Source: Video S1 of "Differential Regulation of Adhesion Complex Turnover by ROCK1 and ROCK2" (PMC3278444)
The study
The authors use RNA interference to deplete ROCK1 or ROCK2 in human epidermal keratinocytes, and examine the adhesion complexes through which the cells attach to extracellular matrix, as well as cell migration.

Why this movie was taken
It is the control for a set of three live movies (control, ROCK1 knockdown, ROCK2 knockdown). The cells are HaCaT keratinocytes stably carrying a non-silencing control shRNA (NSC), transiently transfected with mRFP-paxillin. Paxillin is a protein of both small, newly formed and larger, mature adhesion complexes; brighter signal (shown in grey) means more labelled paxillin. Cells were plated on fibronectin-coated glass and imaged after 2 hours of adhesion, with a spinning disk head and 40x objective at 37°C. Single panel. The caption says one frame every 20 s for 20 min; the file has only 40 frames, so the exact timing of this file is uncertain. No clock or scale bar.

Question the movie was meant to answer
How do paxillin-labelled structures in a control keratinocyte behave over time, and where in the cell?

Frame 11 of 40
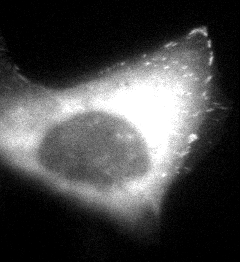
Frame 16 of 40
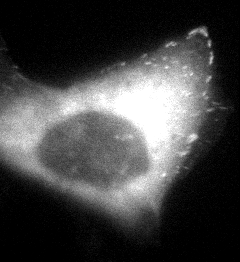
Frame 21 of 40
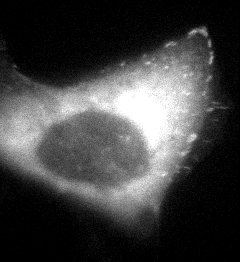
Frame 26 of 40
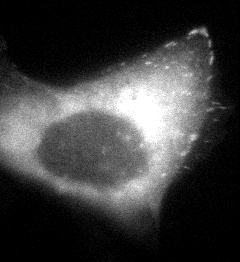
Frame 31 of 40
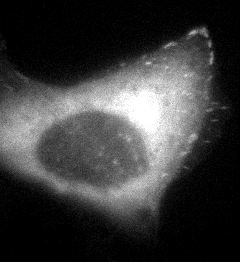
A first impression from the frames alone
Old side-margin plaques lose paxillin while new veil contacts next to them gain it. Seen: the oblique plaque and later the large anchor dim beyond general bleaching, while streaks a short distance outward appear faint around frames 7-12 and strengthen. Neither bleaching nor a simple focus change gives opposite trends so close together. Inference: adhesive load or a limited local pool of adhesion proteins may pass from old to new contacts without the cell moving. Alternatively the veil belongs to a neighbour and the two trends are unrelated.

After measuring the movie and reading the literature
Old cell anchors fade while edge contacts grow
Along one edge of one nearly stationary skin cell, older attachment points lose a labelled protein while several new ones in a thin flap just outside gain it; this resembles ordinary renewal, and a link between the two could not be shown or fully ruled out.

The link between fading and growing contacts cannot be settled here: force, actin and membrane identity were not imaged, and there is one control cell.

What is seen holds. Along the right margin, 5 of 5 measured paxillin plaques at the base of the thick body fade beyond bleaching, while 4 of 6 contacts in a thin veil just outside gain; one is flat and one rises then falls. The oblique plaque ends at about a third of its starting signal, the anchor at about 0.6. All four gainers rise even uncorrected. The two lower ones, growing five- to nine-fold, are secure; the two crowded upper ones are less so, because an empty control position among them drifted by a similar amount. Grey values are nearly linear and drift is below a pixel.

The proposed transfer is not supported. Pair by pair, near losses and veil gains are no more opposed than distant pairs, and 4 of 14 distant plaques also fade to 0.65 or less. A limited pool of labelled paxillin is improbable: loss and gain are each under one per cent of adjacent cytoplasmic signal, a rough comparison. Two results cut the other way. Loss seemed concentrated near the veil with one plaque list (p=0.009), not with stricter ones (p=0.11-0.14). Summed signals were anticorrelated with gains leading losses by three frames, beyond nearly all distant sets, but this disappears at a larger aperture. Planted transfers show that the pairwise test misses small events and most events in the large anchor; steady transfer is invisible to it. Weak mechanical handover therefore remains possible.

Ordinary turnover fits best, at about 75%. The veil tapers into this cell's margin and retracts late, and both late streaks lengthen inward from nearly fixed outer ends; that it is the cell's own lamellipodium is inferred. Inward growth of edge contacts is published for filopodia, formation of paxillin contacts in the lamellipodium for spreading cells, and birth near the edge with death further in for fibroblasts, the nearest known result.

In the ROCK1-depleted movie contacts rise in a new process while most plaques dim everywhere; in the ROCK2-depleted movie one contact grows beside stable plaques. Neither replicates the control.

The source paper counts appearing and disappearing adhesions and shows this cell as a still; its stained-cell figures add no time course. The pairing is not described there. The observation is real but ordinary, so I score it low.

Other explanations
1. Load passed from old to new contacts, about 12%. For: close neighbours with opposite trends; the fragile 3-frame lead of gains over losses, an order that unloading would predict; roughly collinear contacts (193,114), (209,110), (223,107). Against: not robust to aperture; distant plaques also fade. No force data.
2. Limited local pool of labelled paxillin, about 3%. For: summed near loss (about 4,900) and veil gain (about 2,600) are of the same order. Against: each is under 1% of the 915,000-unit adjacent cytoplasmic signal, a rough figure that includes out-of-focus light and clipped pixels. A scarce unlabelled partner is untested.
3. Veil belongs to a neighbour, so the trends are unrelated, about 7%. For: no membrane marker; veil much dimmer than the body. Against: it tapers into this cell's margin at both ends, with no labelled body to its right.
4. Bleaching, focus, drift or display as the whole cause, about 3%. Against: four streaks rise in uncorrected values. Late defocus may exaggerate the anchor's final drop.

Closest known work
Nearest: PMC3136503 (opened in part). EGFP-paxillin in fibroblasts, 21 cells: 63% of adhesions are born within 5 µm of the edge, 27% die there, mean death distance 9.5 µm; its introduction describes turnover at the base of the protrusion. Same: outer birth, inner loss. Differs: fibroblasts, no pairing of individual contacts.
PMC4167701 (opened in part): filopodia shaft adhesions elongate rearward and mature where the lamellipodium cycles. Same: streaks growing inward in a thin edge. Differs: β3-integrin, filopodia, fibroblasts.
PMC2535565 (opened in part): paxillin contacts form in the lamellipodium of spreading cells. Differs: no fading neighbours.
PMC4040925 (opened in part): stationary adhesions exchange with a uniform cytosolic pool and do not influence neighbours through primed components; it also says disassembling adhesions may be asymmetric and affect other sites, which keeps a link possible.
PMC5092051, PMC5988567, PMC12494029: abstracts only, not opened.
Left as new: only the unproven side-by-side pairing in a nearly stationary keratinocyte; not found in 8 searches of open papers.

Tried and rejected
Bleaching alone, nonlinear display, drift and duplicates: rejected. Loss enriched near the veil: one list p=0.009, others p=0.11-0.14, not kept. Pairwise anticorrelation: no excess, but low power for the anchor and for small or slow transfers. Summed anticorrelation with gains leading by 3 frames: suggestive, depends on aperture and detrending, not kept as a finding. Automatic peak detection over the whole cell picked up noise and clipped cytoplasm, so plaques were chosen by hand.

